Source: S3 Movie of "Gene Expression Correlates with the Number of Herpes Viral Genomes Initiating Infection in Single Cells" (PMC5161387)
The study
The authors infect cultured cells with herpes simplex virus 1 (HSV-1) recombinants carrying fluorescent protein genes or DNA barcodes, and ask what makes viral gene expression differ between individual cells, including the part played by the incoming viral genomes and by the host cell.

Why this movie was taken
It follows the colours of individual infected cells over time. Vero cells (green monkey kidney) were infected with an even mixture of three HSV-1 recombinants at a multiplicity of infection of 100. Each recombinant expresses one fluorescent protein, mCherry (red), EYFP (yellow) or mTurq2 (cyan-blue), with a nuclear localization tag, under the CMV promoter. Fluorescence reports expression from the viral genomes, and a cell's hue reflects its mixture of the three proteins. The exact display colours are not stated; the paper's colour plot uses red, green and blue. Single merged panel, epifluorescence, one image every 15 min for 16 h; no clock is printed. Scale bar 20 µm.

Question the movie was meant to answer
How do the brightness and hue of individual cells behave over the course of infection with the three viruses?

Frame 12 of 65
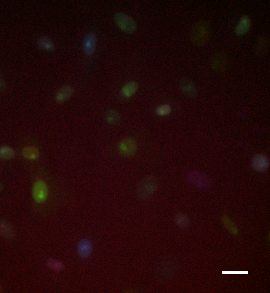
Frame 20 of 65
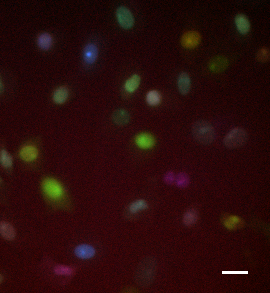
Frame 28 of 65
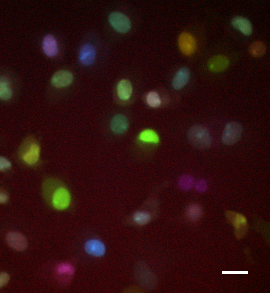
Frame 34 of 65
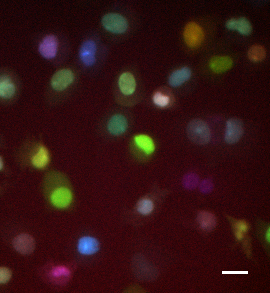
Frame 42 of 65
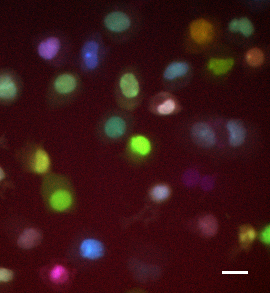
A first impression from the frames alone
One cell's hue moves steadily from EYFP/mTurq2 toward mTurq2, long after expression began. Frames: this dim nucleus looks EYFP/mTurq2-like at frames 12-15, intermediate by frames 24-28 and clearly mTurq2-rich by frames 39-44, with no contact or fusion visible during that time. Most neighbours hold their hue after frame 28. Knowledge: slow mCherry maturation could explain a drift toward mCherry, but not easily a rise of mTurq2 relative to EYFP, because both generally mature faster than this drift. Inference: mTurq2 genomes may have been activated or replicated later than EYFP genomes in this cell, so the expressed mix was not fixed at onset. Background subtraction at low signal could make the early part artificial. The notes report general hue stability and do not single this cell out.

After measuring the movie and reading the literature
One cell's colour drift is a common one
One herpes-infected cell really does turn from greenish to bluish over about eight hours, but 13 of the 15 other cells measured in the same field shift the same way, and the red protein gains on the yellow one too, so the film does not show viral genomes switching on late in this cell.

Each cell in this film can carry three herpes viruses, each making one fluorescent protein, so a lasting change of hue could mean that the set of active viral genomes changed. No test that could show this (genome counts, swapped colours, a replication inhibitor) is available, so the cause stays untested.

The observation is real. In the named cell mTurq2's share of the mTurq2-plus-EYFP signal rose smoothly from 0.28 at frame 9 to 0.52 at frame 43, a twofold change in ratio far above noise, before it touched its neighbour. It ends near equality and not clearly mTurq2-rich.

What fails is the contrast with stable neighbours. Among 16 measurable cells, 14 rose by more than 1.1-fold and 12 by more than 1.25-fold; two of the 14 barely rose, and two cells fell. The named cell is the highest of the 16, 1.6 to 1.8 standard deviations above the rest. Red behaves like blue: mCherry gained on EYFP in 13 of 16 cells, and in the named cell from frames 16-20 on, mTurq2 and mCherry gained on EYFP by 1.63- and 1.53-fold while their own ratio stayed at 0.94. The drift is therefore better described as away from EYFP. YFP is known to bleach and to respond to pH and halide; that these acted here is inferred.

Several measurements go against a simple reporter account. A shared EYFP loss rate fitted without the named cell leaves it a 1.59-fold rise, and different cells need different rates, from -0.03 to 0.34 per hour. The cell's mTurq2 accumulation itself sped up from 2.4 to 3.7 units per frame, and its early corrected production ratio stepped up 1.47-fold, second largest of 16, before levelling off. The red-blue covariation is only marginally beyond what a shared denominator gives (p 0.03 to 0.11). These leave a changing genome mix possible, but the step is early, at dim signal, with mTurq2 already present, and there is no late burst.

The paper reports relatively stable hue, plots ten cells, and states that no later-establishing genomes were identified. My count qualifies 'stable' without overturning that inference. The other two movies were opened and carry one viral colour, so they cannot test it. Passages read in related papers report few expressing genomes and variable onset between cells, but no such shift within a cell.

Conclusion: the drift is confirmed, it is common in this one field, and late mTurq2 genome activation is undemonstrated.

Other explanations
1) mTurq2 genomes activated or amplified later than EYFP genomes in cell 8 (about 0.2). For: after the common correction B per unit EYFP production still steps from 0.57 to 0.84 between the first two windows, a 1.47-fold step, second of 16 (cell 21, 1.63); largest residual rise of 16 (1.6 sd). Against: thereafter it is flat (0.84, 1.00, 0.83), so no late change; mTurq2 is already visible at f9-11; mCherry rises with it; lag is inside the field's range.
2) Early low-signal background error (about 0.05): two backgrounds agree and the ratio rises while both channels are bright, but the early step rests on B values of 3-16.
3) Display scaling, clipping, uneven field (about 0.05): EYFP background is steady; no correlation of drift with x, y, brightness or growth (16 cells, all p>0.18, low power). Raw files and gamma are unavailable.
4) Contact or glare from the pinkish neighbour (under 0.03): drift precedes contact, seen at about f46-50.
5) Spectral bleed (under 0.05): the magenta cells have G of 2-4 and a pure green-yellow cell has B of 0.

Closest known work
Nearest: PMC5161387 (opened), same movie, plots hue of ten cells and calls it stable; left as new here is only a count of the drift in 16 cells and its direction away from EYFP. Others, passages only: PMC5138200 (opened), three-colour recombinants counted, live imaging in one colour; PMC5671993 (opened), onset varies by over 3 h between cells, not between genomes in one cell; PMC9431706 (opened), same three viruses, colours counted at fixed times; PMC6546242 (opened), few genomes start replication compartments, no hue tracking; PMC5607329 (opened), YFP bleaching, pH and halide sensitivity, which would make the drift ordinary. None of the passages read shows late activation changing a cell's hue. Search was limited to ten queries of titles and abstracts.

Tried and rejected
The claim that one common EYFP loss explains everything: rejected, own best rates differ from cell to cell and 2 of 16 cells fall. My earlier wording that cell 2 was flat while also counted as rising was inconsistent; corrected to 1.13-fold. Lag as evidence for late genomes: not distinctive. Excluded from the 16: late starters 16, 17; near-zero EYFP 22, 23 (2.8-3.2-fold, same track nucleus early); no mTurq2 3, 7; dim mTurq2 6 (2.4-fold, larger than cell 8 but early B only 1.9); near saturation 19 (1.0); low-mTurq2 27 (1.3); dim 36 (1.4); edge or merged tracks. First-pass script stopped after its first table. Frames after 46 unused (contact, defocus).

